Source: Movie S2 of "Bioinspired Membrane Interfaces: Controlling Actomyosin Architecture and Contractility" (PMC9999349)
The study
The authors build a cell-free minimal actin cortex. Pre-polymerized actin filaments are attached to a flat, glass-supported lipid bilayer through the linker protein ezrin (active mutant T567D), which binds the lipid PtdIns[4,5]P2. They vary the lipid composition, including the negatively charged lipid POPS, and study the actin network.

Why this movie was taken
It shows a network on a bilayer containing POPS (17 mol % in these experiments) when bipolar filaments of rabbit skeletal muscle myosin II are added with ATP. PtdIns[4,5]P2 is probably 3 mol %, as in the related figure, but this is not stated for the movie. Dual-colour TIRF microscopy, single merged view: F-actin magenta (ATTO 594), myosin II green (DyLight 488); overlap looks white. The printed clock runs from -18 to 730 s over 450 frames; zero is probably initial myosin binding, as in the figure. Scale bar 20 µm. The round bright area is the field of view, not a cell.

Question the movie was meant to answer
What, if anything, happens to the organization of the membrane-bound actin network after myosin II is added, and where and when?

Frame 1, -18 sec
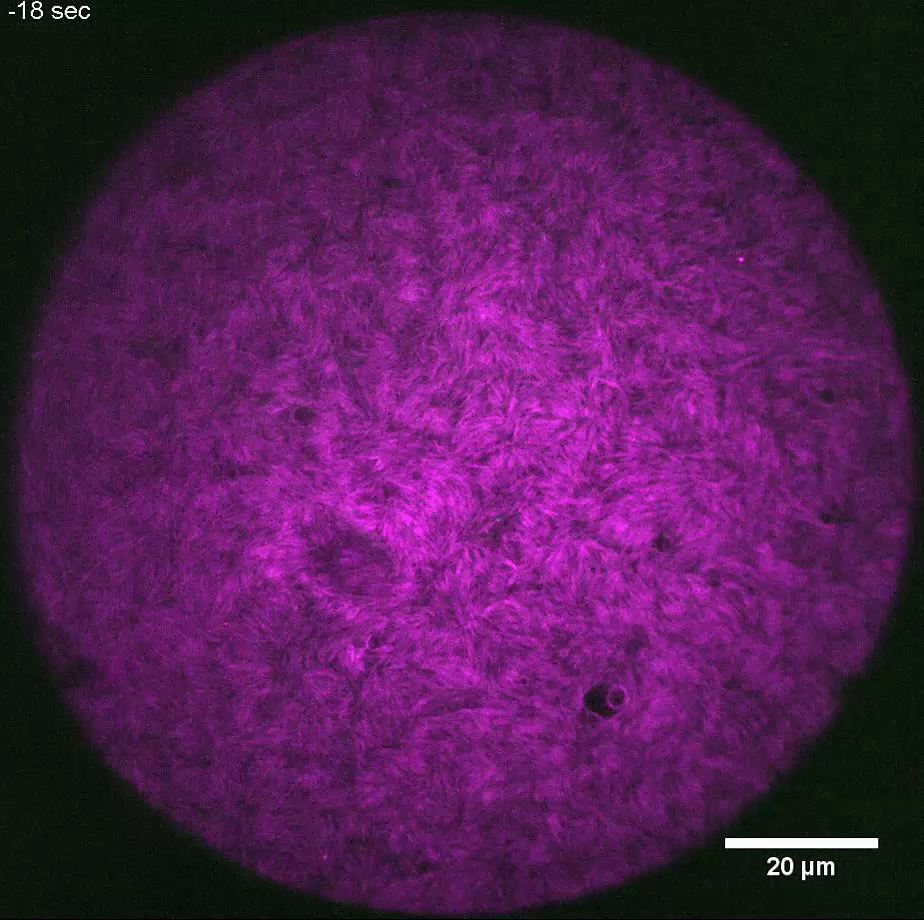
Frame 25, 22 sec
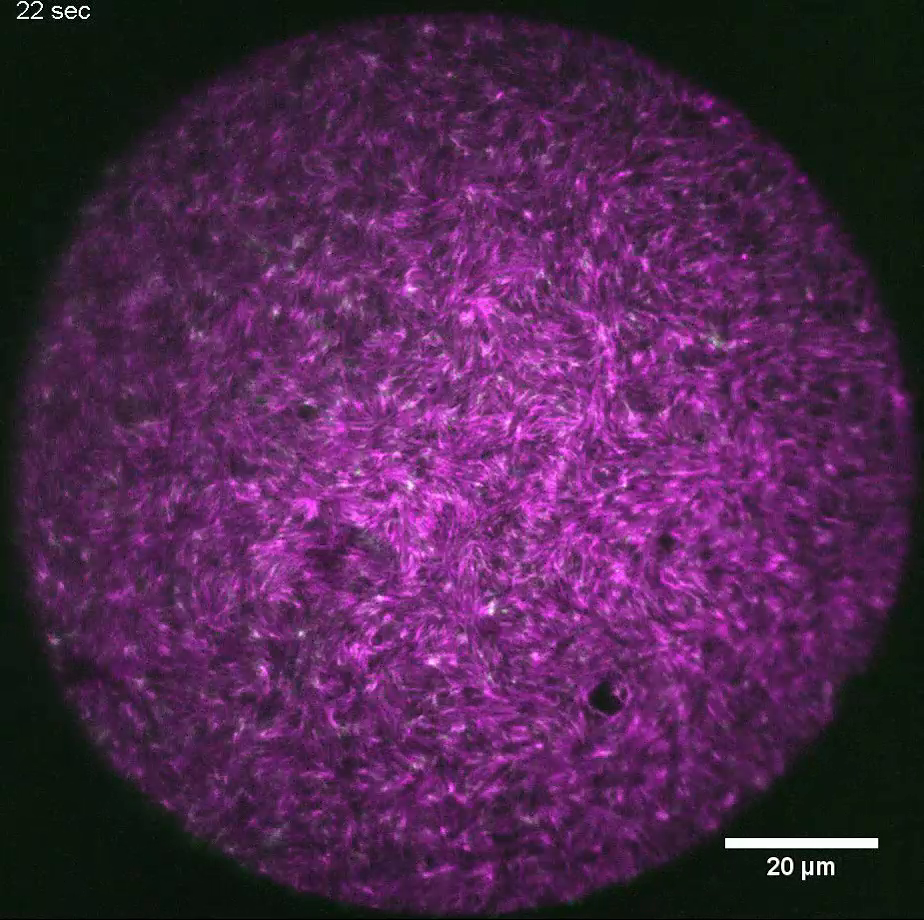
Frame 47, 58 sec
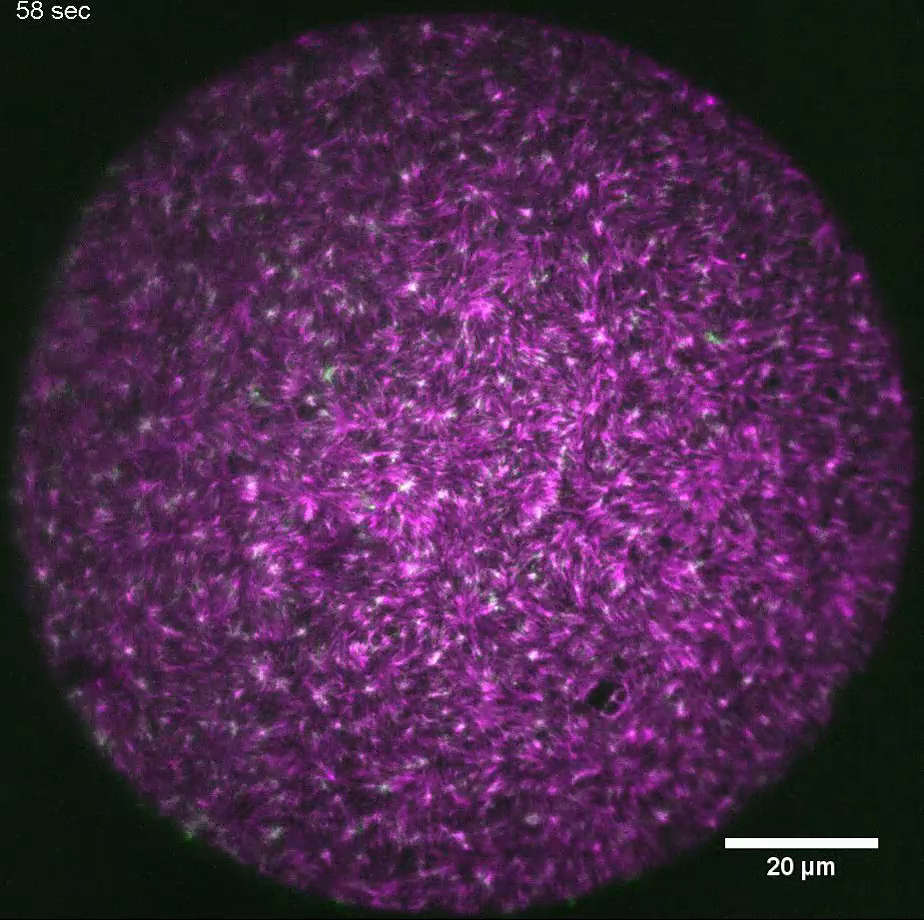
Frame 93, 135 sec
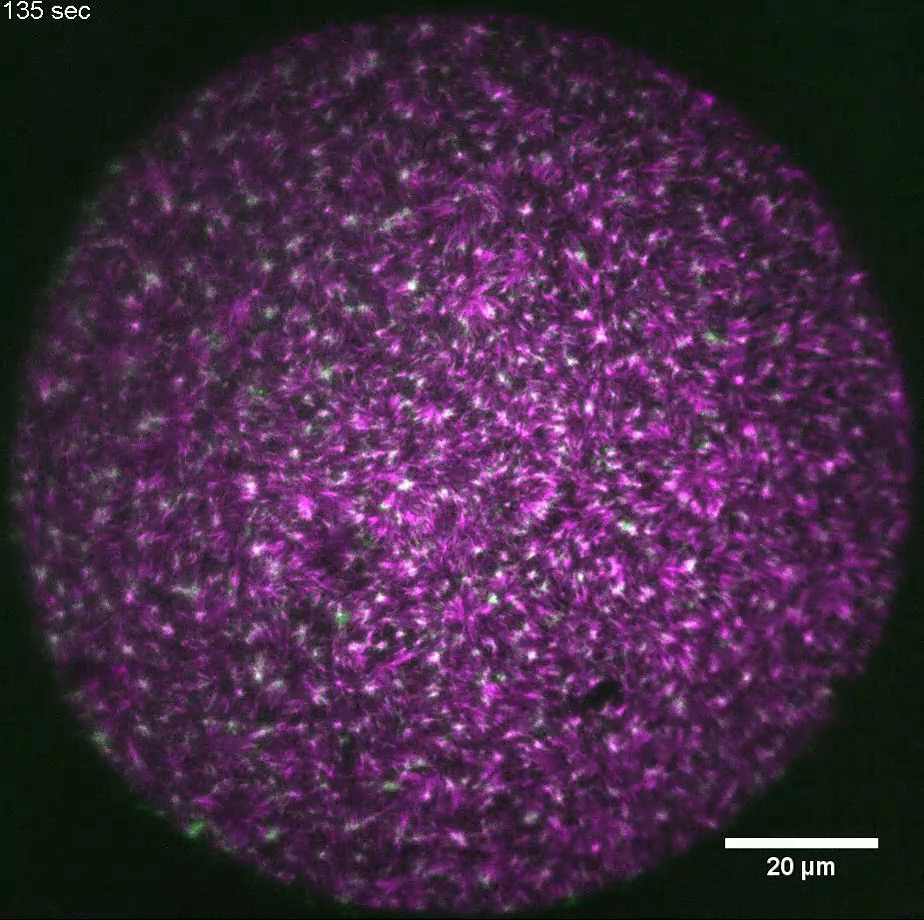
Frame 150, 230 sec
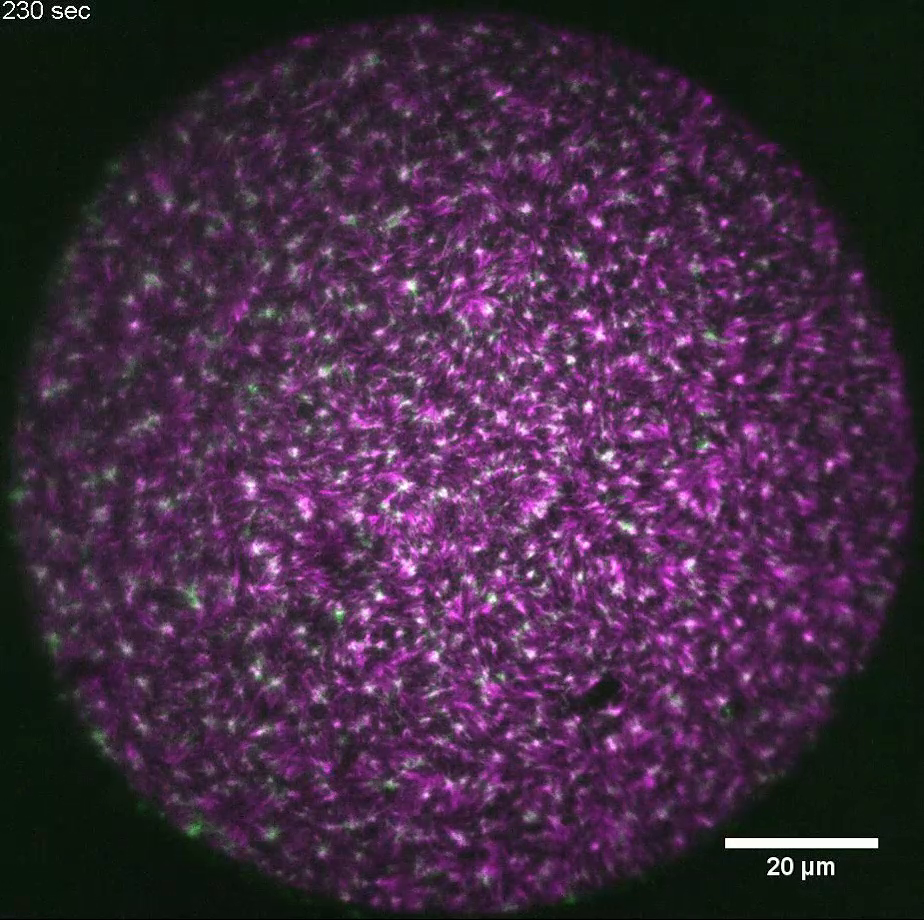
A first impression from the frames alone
Radial splays in the mat before myosin seem to become the larger, actin-rich asters. Seen in frames: at -18 to 2 s the mat is not only curved; at a few places filaments fan out radially, notably at lower centre and left of centre. At about the same places, actin-rich radial clusters stand out after myosin acts (lower centre from frames 26-39 to about 103; left of centre in later frames). The upper-centre cluster is bright by frame 25 and still there at frame 450. These are wider and more actin-dominated than the typical compact node. Established: active-matter models predict that contractile polar or nematic filaments respond differently at splay and at topological defects. Inference: the alignment of the passive mat may decide which clusters become large asters, with myosin fixing the existing splay instead of building it. The notes treat initial order only through one bundle row. Matching by eye on contact sheets is the weak point.

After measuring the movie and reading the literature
Early filament fans do not predict large asters
The actin mat does contain fan-shaped patterns before myosin arrives, but in this movie only 5 of the 40 most actin-rich later clusters lie within 2 µm of a full fan, about the 6 expected by chance, while 32 of 40 lie where the mat was already denser than average.

The claim needs large actin-rich clusters to lie nearer early fans than chance. That test came out against it in this movie: at frames 93-103, 5 of 40 top actin clusters are within 2 um of a full fan (chance 5.8) and 8 of 40 when restricted to actin-dominated clusters (5.8, p 0.22). Tests that cannot be run: filament polarity, and any experiment that changes the initial order.

What is seen. Before myosin appears (frames 9-10) the mat is a patchwork of aligned domains with reproducible fans, 81 sites in one field. Later, lasting actin-rich clusters stand out; the upper-centre patch sharpens from 1.24 to 1.77 times its surroundings. In the regions named, 0 of 4 main clusters sat on a fan centre (early radial percentiles 4, 15, 12, 54), although all 4 were on above-average density.

What predicts clusters is early density: 32 of 40 actin-picked and 31 of 40 myosin-picked clusters are on above-median density. The other 8 and 9 are not. Dense sites gain actin (z 5.5-7.4) and myosin (z 2.7-3.5), against z 0.1-1.0 for actin at full fans. This looks like memory more than amplification: the slope is below 1, and Movie S1 keeps its density pattern without contracting. The cause is untested.

Measurements against this reading. At frames 440-450, 8 of 40 actin clusters are near full fans, z 3.0 against density-matched asters by one method, but 5 of 40, z 0.9, by the other. One-sided fans gain actin with z up to 2.3. In Movie S3, one-sided fans lie near 13-14 of 40 actin clusters (7.9 expected, p about 0.035), full fans near 11 of 40 in one actin-rich set (p 0.03), and density matching does not remove the one-sided excess (z 1.3-4.7). But Movie S1 has a similar one-sided excess at its brightest actin (7-8 of 40 against 2-3, z 2.9-3.4), so it does not require asters. A possible myosin preference for ring-like sites here (15-17 of 40) is post hoc, absent in Movie S3 and prone to bias.

So splay fixing by myosin is not supported in this one contracting movie; an effect on under about 30% of clusters is not excluded. The paper shows fans (Figs 2-4) and relates average order to contraction (Fig 5B) but does not map sites. The nearest paper opened, PMC9894751, has actin defects steering microtubules; what remains is a modest negative test.

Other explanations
(1) Splay seeds large asters: about 7%. For: one-sided fans in Movie S3 (11-16 of 40), one late full-fan count here (8 of 40, z 3.0, one method), half-fan forward z up to 2.3, and comb-like fans beside the upper-centre patch at frames 13-52. Against: 5 of 40 at frames 93-103, no excess above median in any main-movie set, and the same one-sided excess in Movie S1 without contraction. Power is limited: about 12 of 40 clusters would have to move onto fans to reach z about 2. (2) Fan texture merely persists: seen but weak, map correlation 0.31 at frames 20-30, 0.13 at 93-103, 0.11 at 440-450 (null sd about 0.03). (3) Myosin clusters prefer curved, ring-like places: one-sided rings near 15 and 17 of 40 myosin peaks vs 8.0 and 10.5, z 2.9 and 2.6; not in Movie S3 (z 0.9, 0.4). Post hoc, and bright blobs read as rings; unproven, about 5%. (4) Fixed illumination: shared pattern r 0.20-0.33, removal changes nothing. (5) Drift: 2-6 px, corrected. Other or mixed: about 8%.

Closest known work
PMC9894751 (opened, passages): nearest. +1/2 defects and splay of a passive actin nematic on a lipid bilayer funnel gliding microtubules. Same: passive defects steer active matter. Different: no myosin asters. PMC6171965 (opened, passages): simulated asters form from random filaments; no nematic mat. PMC9999349 (source, opened in part): order of the whole network against contraction, not local sites. PMC8791053 (not opened): theory of flow around active nematic defects. Left as new: only a site-by-site negative test in one contracting movie.

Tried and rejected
Two orientation methods, three radial scales, half-fan, half-ring, splay, bend, local order and defects; actin- and myosin-picked peaks; displacement, rotation and density-matched nulls; forward and backward tests. A check returned no output and was replaced by a check. Dropped idea: fans are poor in myosin. Forward z is -0.1 to -1.9 and only 12 of 40 myosin peaks are above median radial score against 20 (p 0.993 one-sided), but early-density peaks matched for density give 12.7 (z -0.2), so this is the bias that bright blobs read as rings; against density-matched smaller asters it is z -2.3 with one method and -1.3 with the other. Early radial score predicted radial score around clusters at frames 25-35 (partial r 0.13-0.24), not at 93-103 for myosin peaks (-0.04 to 0.06). Many tests were run; isolated z of 2-3 are expected.

